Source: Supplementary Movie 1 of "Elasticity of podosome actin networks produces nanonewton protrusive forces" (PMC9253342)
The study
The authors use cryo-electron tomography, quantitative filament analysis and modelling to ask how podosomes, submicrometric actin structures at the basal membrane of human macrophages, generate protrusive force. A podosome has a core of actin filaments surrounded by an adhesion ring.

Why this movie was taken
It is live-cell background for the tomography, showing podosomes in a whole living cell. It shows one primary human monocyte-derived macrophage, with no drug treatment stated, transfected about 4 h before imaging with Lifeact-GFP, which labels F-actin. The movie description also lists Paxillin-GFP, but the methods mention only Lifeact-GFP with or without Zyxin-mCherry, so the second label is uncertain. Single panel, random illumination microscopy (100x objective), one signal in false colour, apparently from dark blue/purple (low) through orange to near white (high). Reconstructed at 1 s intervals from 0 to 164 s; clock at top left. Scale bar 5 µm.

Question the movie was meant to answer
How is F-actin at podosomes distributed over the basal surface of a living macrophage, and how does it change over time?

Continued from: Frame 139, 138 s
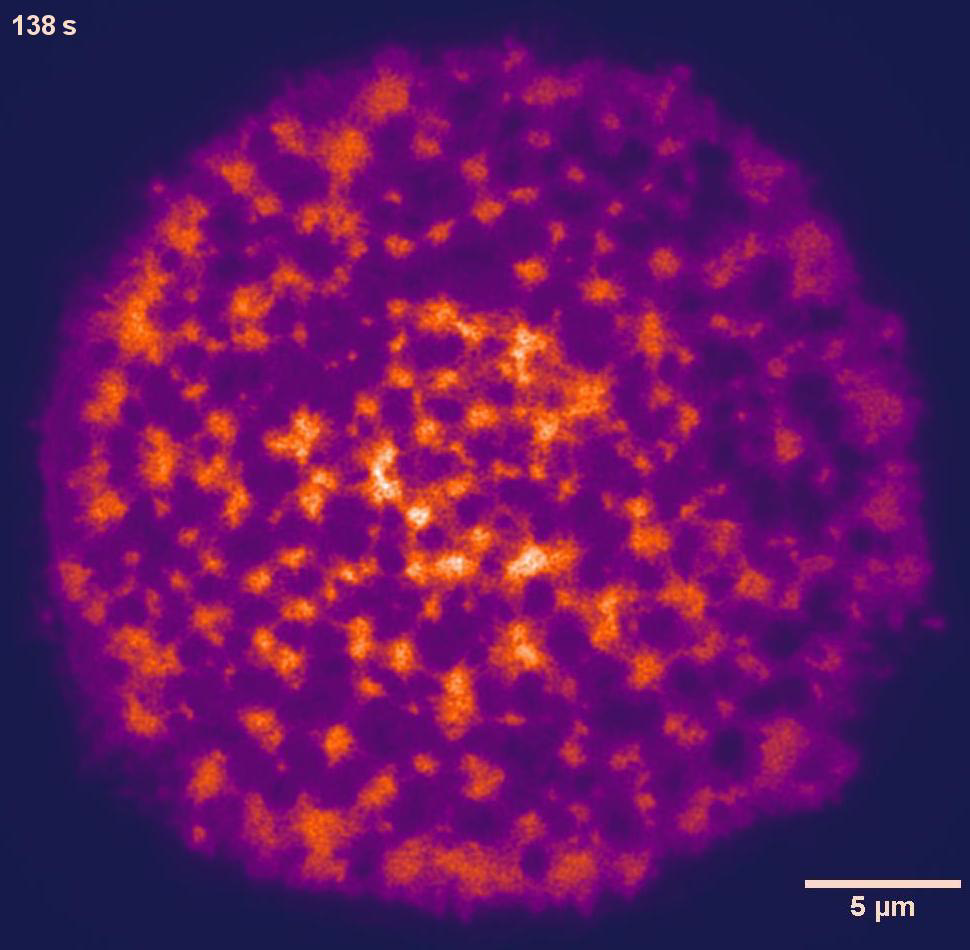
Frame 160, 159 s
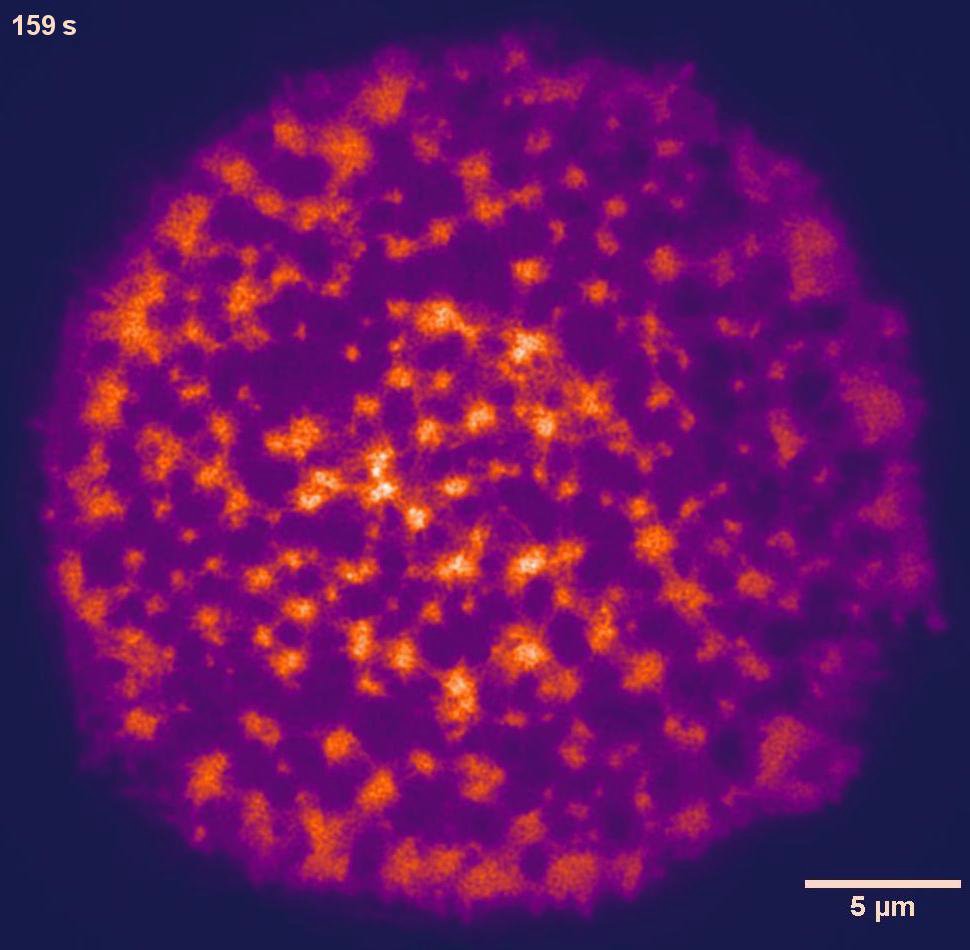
The macrophage keeps most of its central podosomes but goes on stripping F-actin from between them, so the island changes from a mesh into more separate, compact cores. Many cores hold or gain F-actin in place meanwhile, which argues against bleaching alone, but the loss is selective rather than confined to mesh: the weakened lower-edge core halves and another mid-island core fades out. Sparse interstitial actin is probably being severed while Arp2/3 still feeds the surviving cores; contraction could also gather it inward. A few fine filaments remain between cores, perhaps links previously hidden by the mesh.

The crescent-shaped core resolves from about 148 s into two actin-rich lobes less than 1 µm apart, joined by a bridge only modestly weaker than either. This could be early division, though uneven turnover within one cluster would look similar. Its neighbour on the side of the old border gains actin, mainly after 152 s. In the gap that opened there, the lobed cluster continues to waste, but one dot grows into a small new core, so the membrane can still nucleate.

During the first clearing, mesh and cores were lost together; here most cores outlast the mesh, so the two can be regulated separately.

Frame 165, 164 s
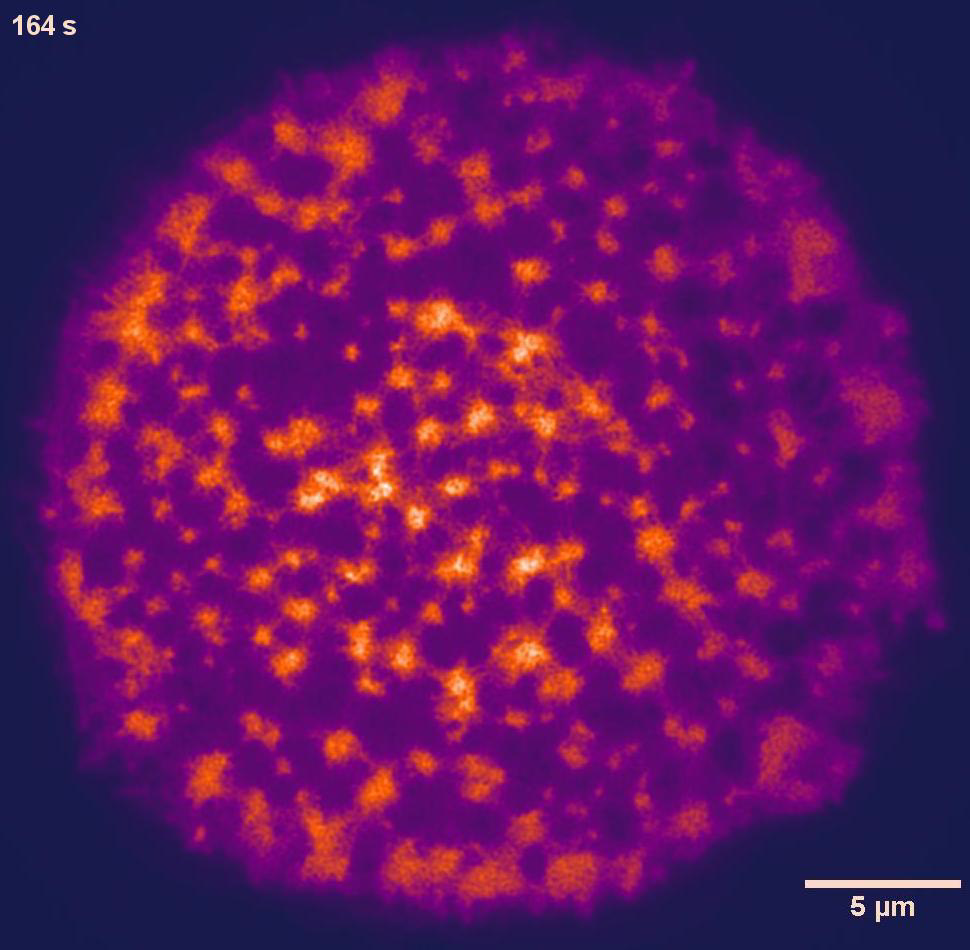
The macrophage holds its podosome array almost unchanged over these last 5 s, with central cores and rim patches staying in place and only slight shifts in F-actin content. The fading lower-edge core of the island is nearly gone, the clearest exception. During the first clearing, a similar interval removed about 15% of the mid-cell's starting F-actin, against about 2% here, so assembly and disassembly are now probably close to balance, although continuing turnover cannot be seen directly with Lifeact.

The two-lobed core stays joined by its bridge, so division remains unproven. Thin filaments between central cores persist from second to second, which supports real links rather than noise. The gap toward the old border keeps its single small new core, and its lobed neighbour shows no clear further loss.

Over the whole movie, the macrophage cleared its centre in about 20 s, almost synchronously, then rebuilt it over roughly 70 s with cores that largely stayed put, and has since lost central F-actin slowly. That is one loss-and-recovery episode: repetition was not shown, and no travelling front was clear.

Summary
This macrophage keeps a cell-wide podosome array on its basal surface. From other work, Arp2/3-driven actin polymerisation in each core pushes the membrane down, while adhesion rings and lateral actomyosin cables bear the counter-pull. At 0 s well over a hundred F-actin foci, many joined by fine filaments, fill a footprint about 27 µm across. From the first seconds the macrophage dismantles its mid-cell array: mesh and cores fade together and in place, mostly gone by about 20 s, while F-actin near the rim rises by about half and the total stays nearly constant. From about 26 s new cores form at the cleared zone's edge, and from about 45 s inside it. By 75 s the centre is largely repopulated and connecting, as the peripheral net breaks up. Central F-actin peaks near 100 s, above its starting level, then falls slowly as the mesh thins, some cores fade and most persist; by 164 s change is slow. The outline advanced only about 1 µm, so this was mainly internal remodelling, probably shifting local nucleation and severing.

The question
The movie answers this partly. It clearly shows F-actin concentrated in submicrometre to micrometre foci, singly or clustered, linked by fine filaments and sparser mesh across the basal surface (0, 138 and 164 s). That distribution is not fixed: the macrophage empties its centre into a peripheral band (44 s), refills it (75 s), then keeps compact central cores and broader rim patches (164 s). Most foci grow or fade in place rather than migrate, and few rebuilt cores return to old sites. Because this is one loss-and-recovery episode, it cannot show how typical or repetitive the behaviour is; another macrophage from the same study, filmed for 210 s, showed no such clearing. Adhesion rings, filament architecture, turnover within steady cores and force are not resolved by this signal.

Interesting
First, the centre clears as one region about 14 µm across while rim actin changes oppositely. Its middle leads its edge by only about 3 s, too fast for the actin waves known in macrophages (2.4 µm/min, PMC12111861), so a cell-wide signal or sudden loss of mechanical support is more likely. The event is certain; the cause is not, and membrane lifting may contribute. Longer imaging with calcium, RhoA and Arp2/3 reporters and a ventral membrane marker, plus acute Arp2/3 or myosin II inhibition, would separate these.

Second, mesh and cores vanish together early, but after about 110 s the mesh thins while most cores persist, suggesting separate regulation. I am fairly confident in the observation, less in the mechanism. Imaging myosin IIA and cofilin with F-actin, while inhibiting each, would test contraction against severing.

Third, rounded actin-poor gaps nearly 2 µm wide open in the peripheral band by 44 s. They could be local disassembly, vesicles or raised membrane; I cannot choose. Membrane dye, fluid-phase dextran and interference reflection imaging would distinguish them.

